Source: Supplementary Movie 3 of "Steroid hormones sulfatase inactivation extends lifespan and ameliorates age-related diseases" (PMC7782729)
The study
The authors study sul-2, a steroid hormone sulfatase gene of the nematode C. elegans, and STX64, a drug that inhibits this type of enzyme. They test what losing or inhibiting the enzyme does to ageing and to worm models of protein aggregation diseases.

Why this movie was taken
It is the vehicle control for the STX64 treatment in the thrashing (swimming) assay; a companion movie shows a drug-treated worm. It shows one worm of the Parkinson's model, chosen as representative, at day 10, not given STX64. The model, strain NL5901 in the paper, makes human α-synuclein fused to YFP in muscle cells. Compounds were dissolved in DMSO, so the vehicle is presumably DMSO. In the assay a worm is put in a drop of M9 buffer, left 30 s, and its body bends are counted for 1 min; a bend is counted when the head crosses the long axis. The view is a single greyscale panel that appears to be transmitted light, with no fluorescence colour. There is no printed clock or scale bar; 248 frames, frame interval not stated.

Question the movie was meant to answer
How does an untreated worm of this model move in liquid at this age, as a baseline for comparison with a treated one?

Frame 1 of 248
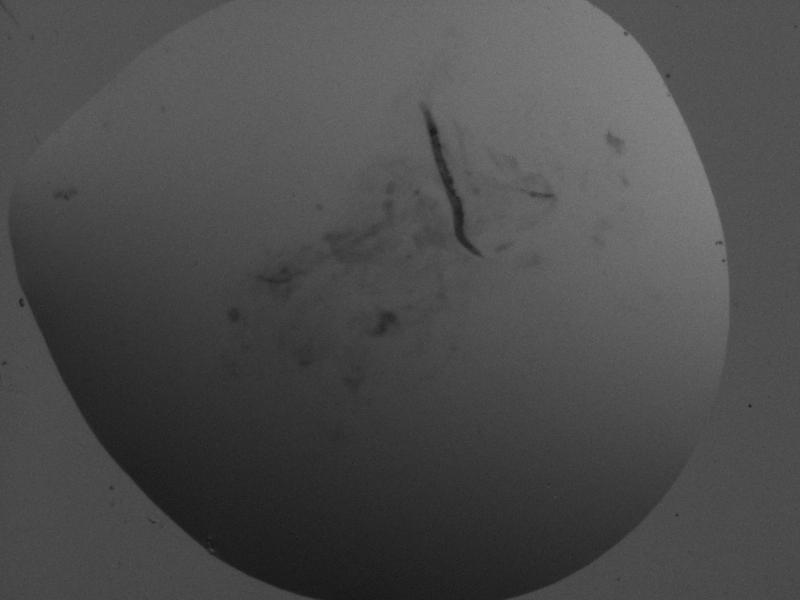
An adult *C. elegans* swims by throwing its whole body into alternating bends, and this assay uses that rhythm to read neuromuscular health. Motor neurons excite the body-wall muscles on one side with acetylcholine, while GABA neurons relax the opposite side; the two sides then swap. Muscle force bends the body against the elastic cuticle and internal pressure, and stretch feedback carries each bend along the worm. In other work, young adults in liquid make one to two full cycles per second, and the rate falls with age.

In this strain those same muscles make human α-synuclein fused to YFP, which is known to form inclusions with age. A slow swim could therefore reflect muscle proteotoxicity, ordinary ageing of muscle or motor neurons, or low drive to swim. Transmitted light shows no inclusions, so this untreated control reports behaviour only.

At this instant the day-10 worm holds most of its trunk nearly straight, with one modest bend close to one end, so contraction is unequal between the two sides only there. The paler tip at the opposite end, ahead of the dark gut, is probably the head with its clearer pharynx. One posture cannot separate a pause from mid-stroke; the bend rate needs later frames.

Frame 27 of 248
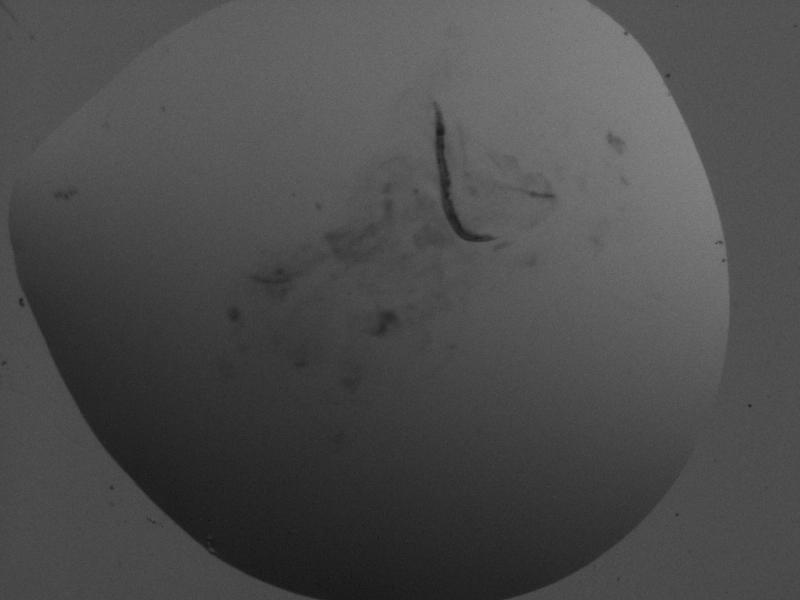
The worm is still generating bends, but they stay mostly near its two ends, so this is not a full swimming cycle. The presumed head flexes to one side, peaks near frame 14, then swings back through the trunk's line by about frame 19. It is farthest past at frame 20, about half as far as on the outward stroke, with a shallow opposite curve in the neck, and then nearly straightens. Muscle on its two sides therefore still alternates, though the return stroke is weaker, and the assay would probably count a bend here.

The opposite end behaves differently: its bend deepens early, then holds on the same side. Sustained muscle tone or weak relaxation there could explain this; low swimming drive is equally possible. The mid-trunk bends little and the worm makes almost no headway, as expected when a bend fails to travel along the body.

In other aged worms, head movement often outlasts whole-body movement, which fits the head assignment without proving it. One worm cannot separate α-synuclein toxicity from ageing, and without a frame interval I cannot give a bend rate.

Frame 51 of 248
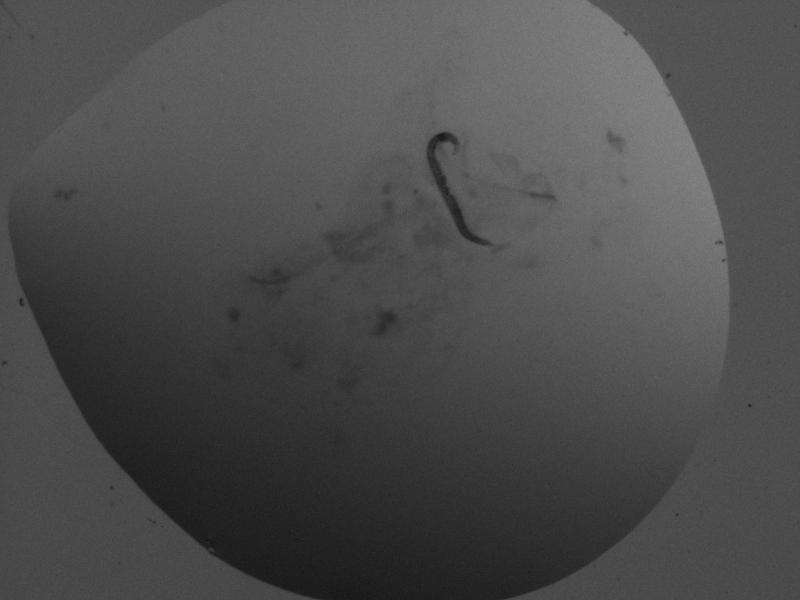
The worm makes its strongest bend so far, and it is confined to the front quarter of the body. The presumed head flexes to one side by about frame 34 and swings back to the trunk's line, perhaps just past it, by frames 39 to 41, with a shallow opposite curve in the neck and the tip still curled to its original side. It then curls again toward that side, tightening from frame 43 into a hook by frame 51. Muscle there can still shorten a long way, so gross loss of contractile force at this end is unlikely to explain the poor swimming.

The weak return stroke recurs and would earn a marginal bend at most, which suggests lopsided drive or poor alternation between the two sides, in motor neurons or in muscle. The shallow opposite curve slips back from the neck to the midbody by about frame 47, but has lost more than half its strength by then. The stroke therefore spreads backward only weakly, and the trunk mostly tilts.

The opposite end keeps its same-side bend until about frame 47, then partly opens by frame 51. That weakens my earlier idea of fixed muscle tone: this region can relax, though it has not reversed.

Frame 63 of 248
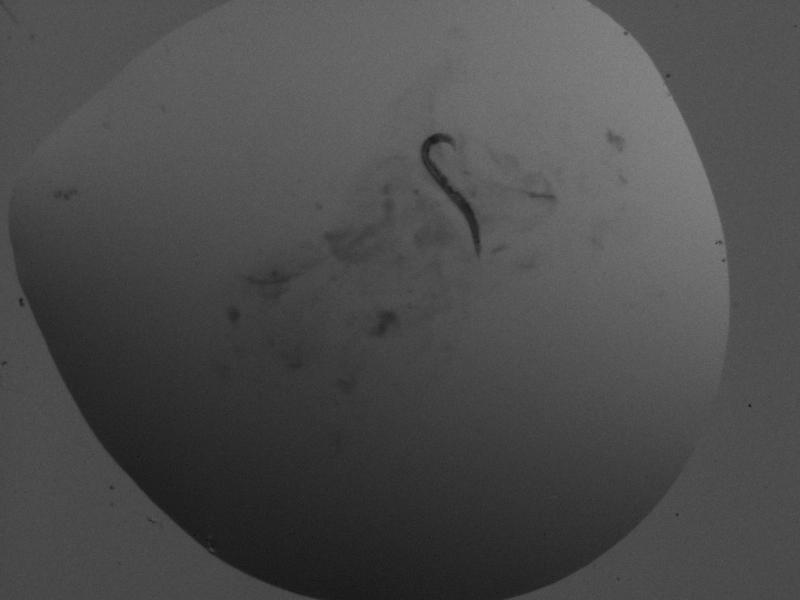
The posterior muscles now switch sides, so the rear of the worm can alternate as well as relax. The presumed tail straightens by about frame 55, crosses the trunk's line by frame 57, then curves gently the other way through frame 63. This supersedes my doubt about reversal there and argues against fixed one-sided tone, though the swap is late and the new bend shallow.

Meanwhile the head stays hooked to its original side. Its tip uncurls slightly while the curve broadens into the neck, turning the body from a C into a shallow S. The new rear curve sweeps tailward, from just behind midbody near frame 53 to the end of the body by about frame 60, picking up where the weak neck curve had reached midbody. The timing fits that earlier neck bend arriving late, and it is stronger in the rear than at midbody, so rear motor circuits probably amplify it; a locally generated bend is not excluded.

The head never crosses the body axis, so the assay would score no bend here. Slow switching of head motor drive or slow muscle relaxation could each explain the prolonged hook.

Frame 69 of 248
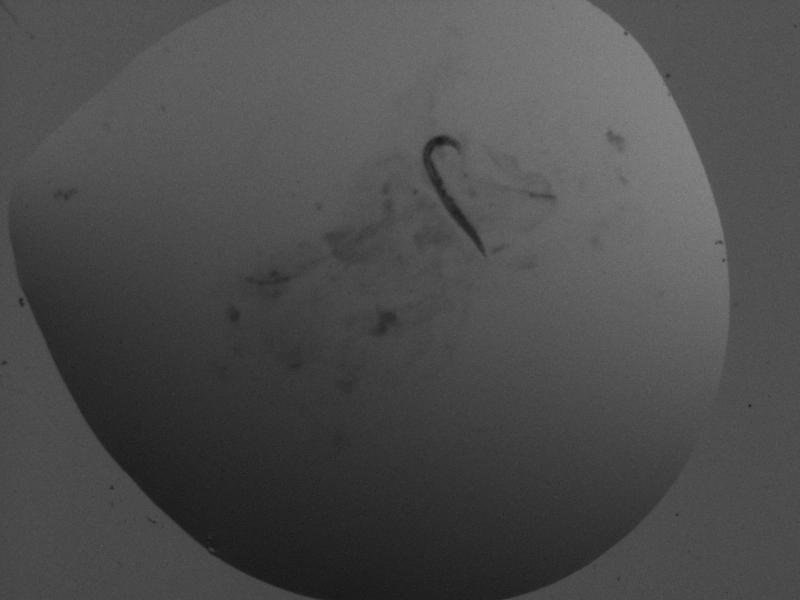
The rear body wall is giving up its recent bend while the head muscles stay contracted on the same side as before. The shallow posterior curve is still clear at frame 63, shrinks toward the tail tip through frames 65 to 67, and is gone by frame 69. Meanwhile the trunk takes on a slight curve in the same direction as the head hook, turning the S back into a J.

This order looks like a weak bend running off the tail as the anterior bend spreads in behind it. It favours slow backward propagation over a locally generated tail bend, though passive recoil of the cuticle as the rear muscles relax could also straighten the tail.

The head has not started a return stroke, so the assay would still count nothing. With the rear switching while the head holds, prolonged drive to one side of the head, or slow relaxation there, probably limits the rhythm here more than failed propagation alone.

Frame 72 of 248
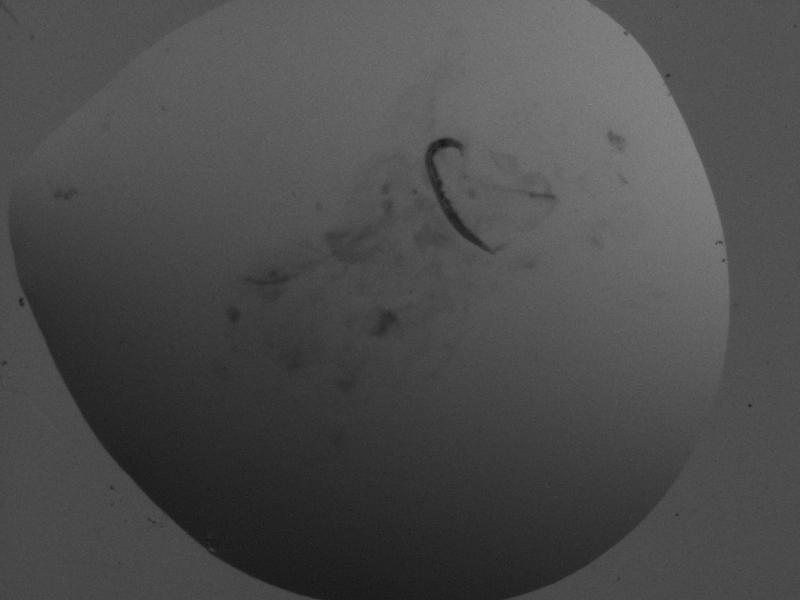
The muscles on the head-hook side are now shortening along the rear half too, so nearly the whole body bends one way. The rear trunk goes from nearly straight at frame 69 to clearly curved by frame 72, and the tail swings toward the head's side, turning the J into an open C. Elastic recoil alone would normally stop near the straight shape, so this overshoot favours active contraction and weakens the passive explanation I raised for the tail's straightening.

The order, head first, then trunk, then rear, fits the bend spreading backward through motor neurons and stretch feedback. Rear circuits could also be firing on their own, since the curve builds across much of the rear at once.

The head stays hooked with only slight changes, so no return stroke has begun. Coupling to the rear therefore works at least partly, while the head's failure to switch sides still looks like the slow step, whether from prolonged motor drive or slow muscle relaxation.

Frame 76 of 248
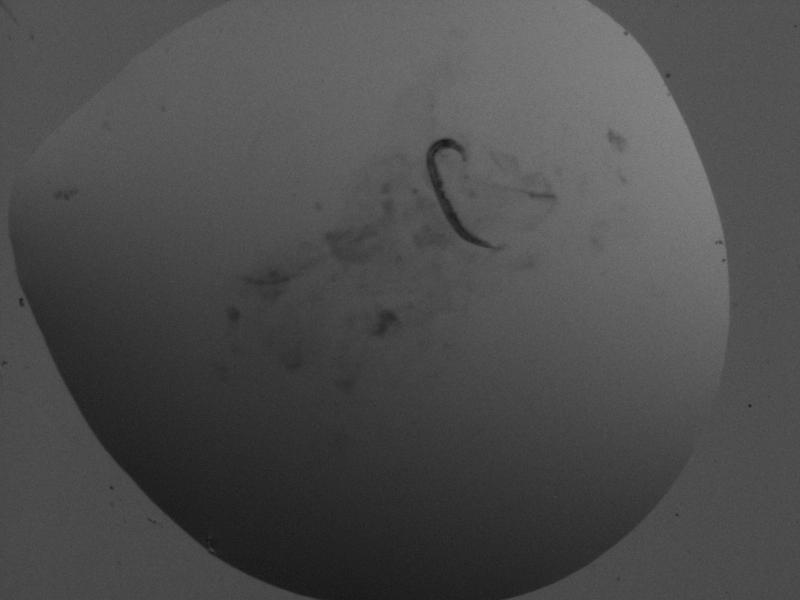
The rear muscles on the head-hook side keep shortening, and the open C deepens. The bend sharpens in the rear quarter between frames 72 and 76 and carries the tail further toward the head's side, while the trunk between the two ends stays fairly straight. Continued motion well past straight strengthens the case for active contraction there.

A C shape is a normal phase of swimming, but a healthy swimmer usually spreads it as a smoother arc. A backward-travelling bend should also have curved the mid-trunk strongly on its way, and that never clearly happened. This tempers my preference for propagation: either the wave crosses the midbody weakly, or rear motor circuits start their own bend, as they can in other work when uncoupled from the head.

The head tip curls slightly further inward, so drive to that side probably persists; slow relaxation alone would not tighten the hook. No return stroke has begun, so the assay would still score no bend.

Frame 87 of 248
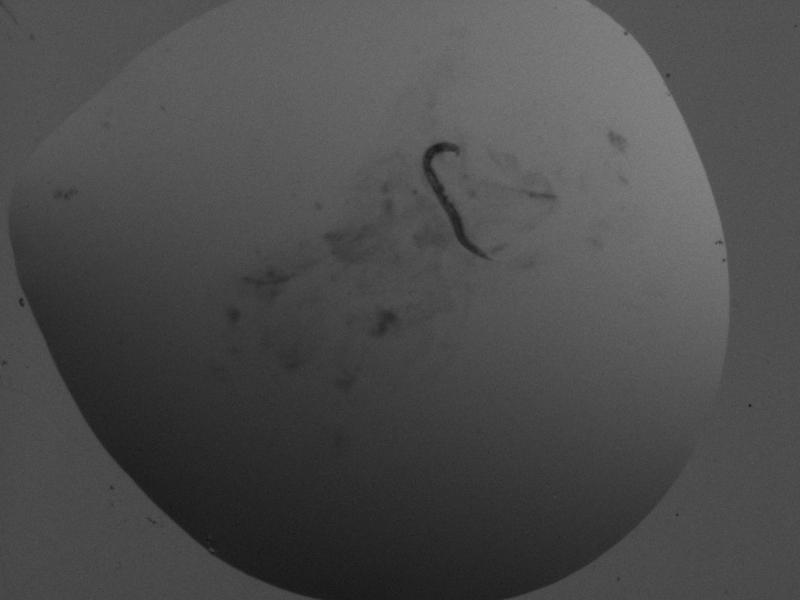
Both ends of the worm loosen together, though neither straightens. The C holds through about frame 80; then the head hook opens by about a third through frame 85 without coming undone, while the tail swings back outward through frame 87, leaving a shallower same-side bend in the rear quarter. A shared dip in motor drive could explain the simultaneous loosening, and at the tail, which has not passed straight, elastic recoil of the cuticle would be enough.

Just behind the midbody the muscles do more than relax: a shallow opposite curve appears there by frame 84 and strengthens by frame 87, with no matching curve in front of it. Recoil would not carry that region past straight, so contraction probably switches sides there.

A wave passed back from the head should show an opposite bend in the neck first, so this favours a rear bend started locally near the midbody. In other work, midbody cholinergic motor neurons can generate their own rhythm (PMC5780042). A remnant of an earlier wave remains possible. The head has not crossed the body axis, so the assay would score no bend, even though the rear is moving.

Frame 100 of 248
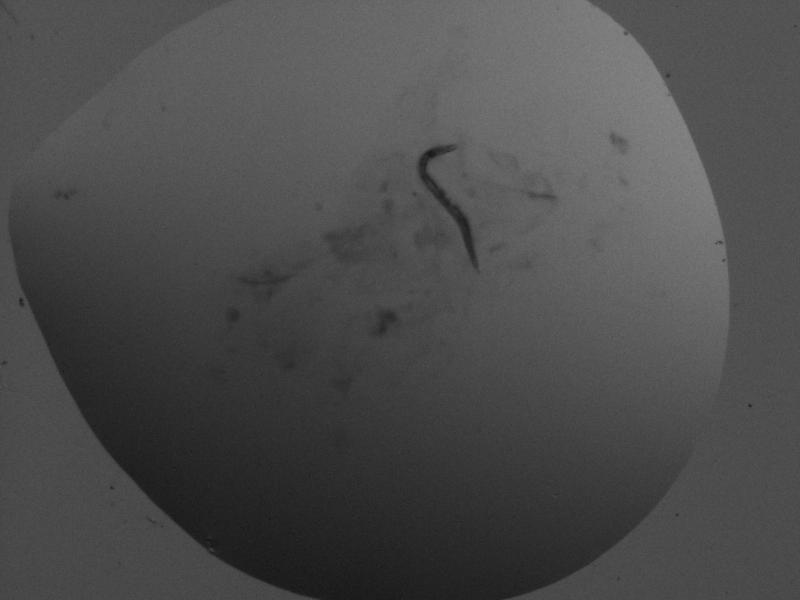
After curling tight once more, the head muscles finally begin to let go, and they do it quickly. The head re-curls through about frame 93 and is still hooked at frame 96, then its tip swings outward by frames 98 to 100, leaving the bend centred in the neck. Such fast opening makes slow muscle relaxation an unlikely cause of the long hook. Prolonged motor drive to that side, or late switching by the head circuit, fits better. The bend's shift from tip to neck is what the start of a backward-travelling wave would look like.

The rear acts first: the opposite curve behind the midbody spreads tailward, straightening the rear around frames 93 to 96 and centring about three-quarters of the way back by frame 100, while the tail tip barely follows. Having passed straight, it probably involves active contraction there, not recoil alone. It moves in the direction of a forward wave but began behind a neck that was still hooked, which strengthens the case for a partly independent rhythm in the rear half. The head has not crossed the body axis, so the assay still scores no bend.

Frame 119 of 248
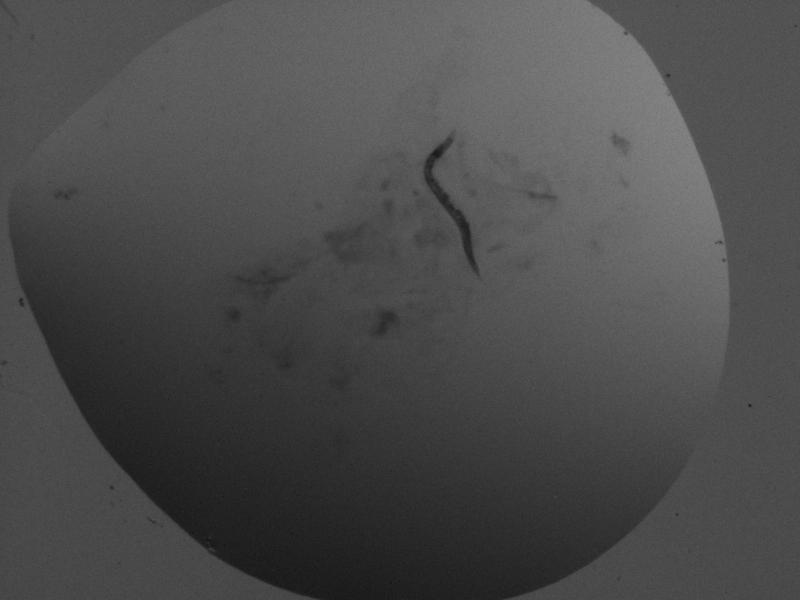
The head muscles now work in quick alternation while the neck and rear hold their bends. The head opens outward by frame 103, flexes back into a hook by frames 109 to 113, and opens again by frame 119, with its tip perhaps curving slightly the opposite way each time it opens. Both phases take only a few frames, so the head muscles can contract and relax promptly, and the head circuit is not always the slow step I had suggested.

The neck bend barely shifts and the tail keeps its gentle opposite curve, so the body stays a shallow S. This corrects my reading at frame 100: the bend did not go on to travel backward. Sustained drive to one side of the neck, or weak coupling from neck to trunk, probably confines the rhythm. In other work, head motor neurons can move the head independently of the body, as in foraging.

The head stays on one side of the trunk's axis throughout, so the assay would probably score none of this vigorous head movement.

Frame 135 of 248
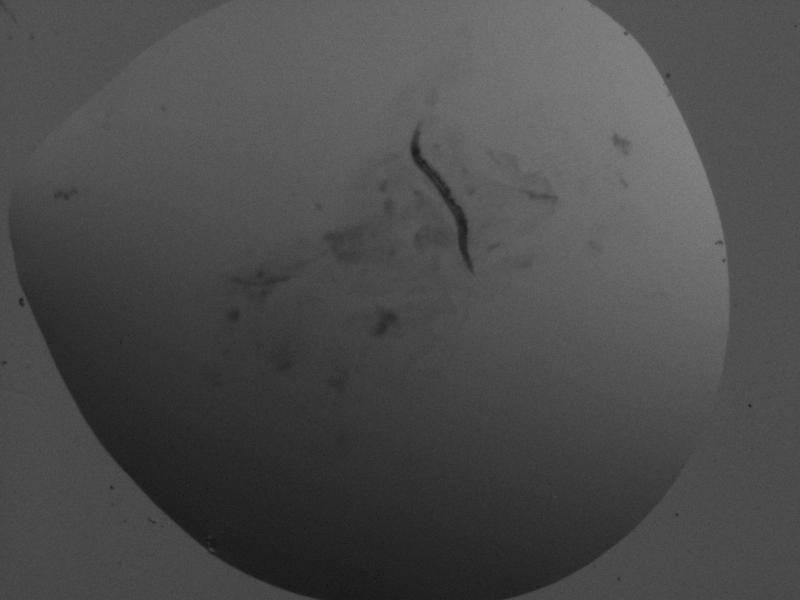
The head completes another flexion and release, and this time the neck muscles let go too. The head stays open to frame 124, hooks to its usual side by frames 127 to 130, then swings out through frames 132 to 135 as the deep neck bend unwinds and the front of the worm comes closer to the trunk's line. The sustained neck drive I proposed at frame 119 can therefore switch off within a few frames, so it is not a fixed contracture.

The remaining bend lies nearer the head than before, because the neck has straightened from its trunk side. A forward-swimming wave would carry the bend toward the tail instead, so local release fits better; a brief reversal-type wave is possible but unproven. The rear keeps its gentle opposite curve at about the same depth, so it does not follow each head cycle; by the end the curve lies slightly closer to the midbody, which would suit a reversal-type wave.

The head still has not crossed the body axis, so the assay would count no bend yet. Passive cuticle recoil could explain the release without opposing muscle activity.

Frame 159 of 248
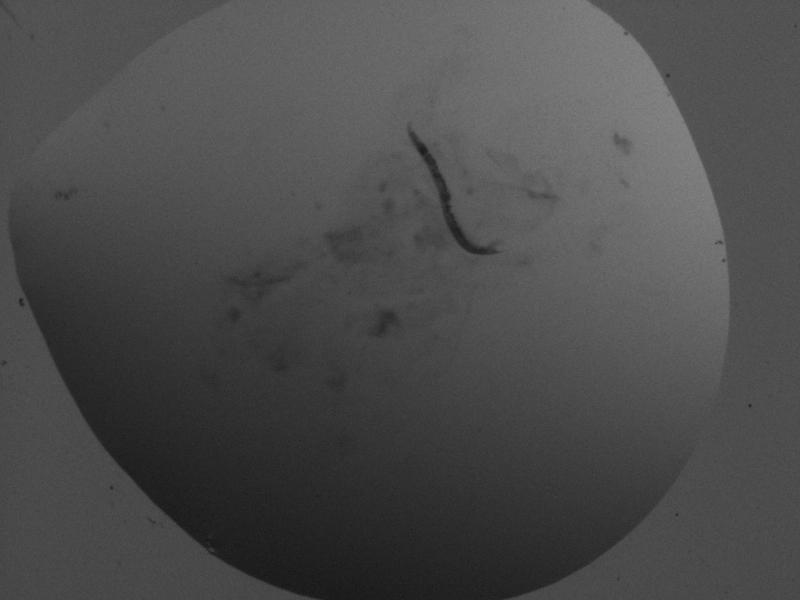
The head muscles finally carry the head to the other side, and then the rear muscles make the main stroke. The head swings past the trunk's line by about frame 137, lies slightly beyond it with the front half almost straight by frame 143, returns to the line around frames 146 to 149, and goes past again to frame 159. It reaches roughly a tenth of a body length beyond the rear-trunk line, so the assay should score a bend. The excursion is shallow beside the usual-side hooks, so the two sides of the head remain unequal.

The tail tip, already tilted to the original head-hook side, bends hard that way from around frame 150 into a strong rear hook by frames 155 to 159, spreading forward as it grows. The opposite-side curve moves ahead of it from the rear trunk through midbody to the base of the neck. A forward-swimming wave would run the other way, so this favours a reversal-type wave, probably driven by the motor neurons for backward movement. It makes the brief reversal wave I called unproven at frame 135 more plausible. A head-tail mix-up is unlikely, because the pale pharynx-like region lies at the other end.

Either way, strong shortening at both ends argues against a general loss of muscle force and points toward drive or coordination.

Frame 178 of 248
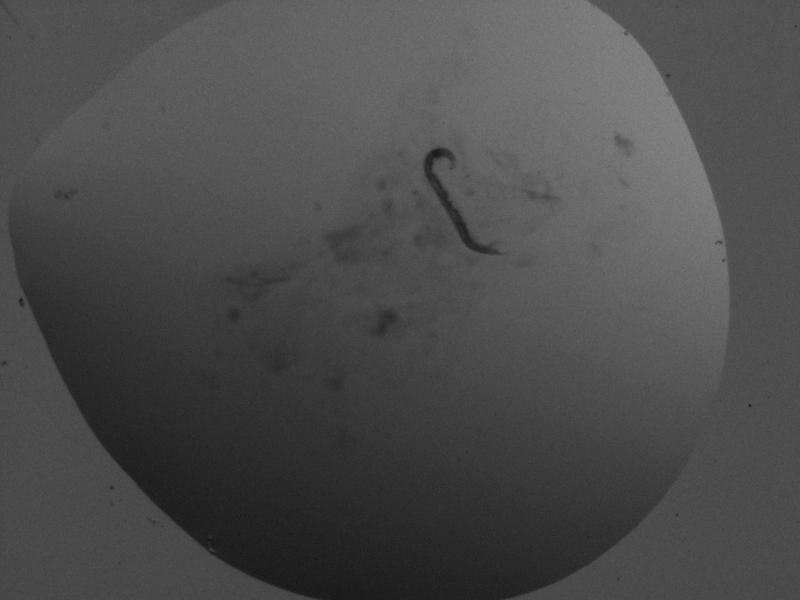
The head muscles launch a new deep stroke to their usual side, beginning at the tip. The tip turns by frame 162, forms a small hook by frame 169, then deepens fastest from there to about frame 175 as the bend takes in the neck. Contraction spreading from tip to neck is how a forward wave begins. The opposite curve lingers just behind the neck to about frame 172, then weakens and slips back toward midbody. A reversal-type wave, as I suggested at frame 159, therefore did not carry on into the head.

The rear keeps its same-side bend, opening slightly near the end, while the trunk becomes nearly straight and the S turns into a C. The two ends contract together with little bending between them, which again suggests weak midbody coupling, in motor circuits or muscle.

The tip started on the far side of the trunk's line and crosses it around frame 161, so this stroke should earn a bend. Its depth shows the head muscles still shorten well, leaving drive and timing as the likelier limits.

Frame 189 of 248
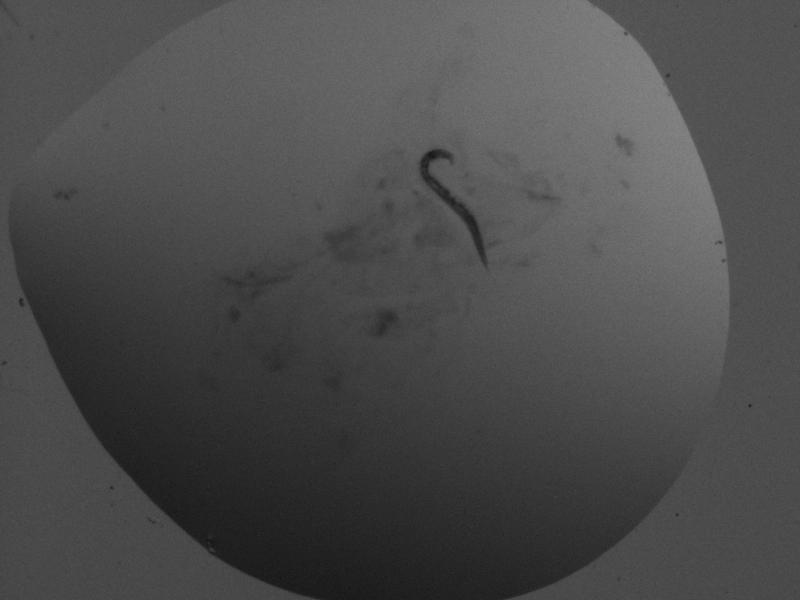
The rear muscles switch sides again while the head stays contracted, turning the C back into an S. The rear bend opens quickly through frames 178 to 183, then the rear curves the opposite way by frames 187 to 189. Passing straight points to active shortening on the other side, beyond cuticle recoil.

The switch sweeps tailward: the rear trunk already leans the new way around frame 183 while the tail tip briefly keeps the old curve. It continues the opposite curve that sat behind the neck near frame 170, which crosses the midbody at about half strength and regains depth behind it. That order fits a forward wave that weakens at midbody and is built up again by rear motor circuits, and gives no support to the reversal I proposed at frame 159; an independent rear rhythm is not excluded. The rear end's fine taper also supports calling it the tail.

The head hook opens slightly at its tip as the curve broadens into the neck, but no return stroke follows. The assay would therefore score nothing, although the rear can still alternate promptly.

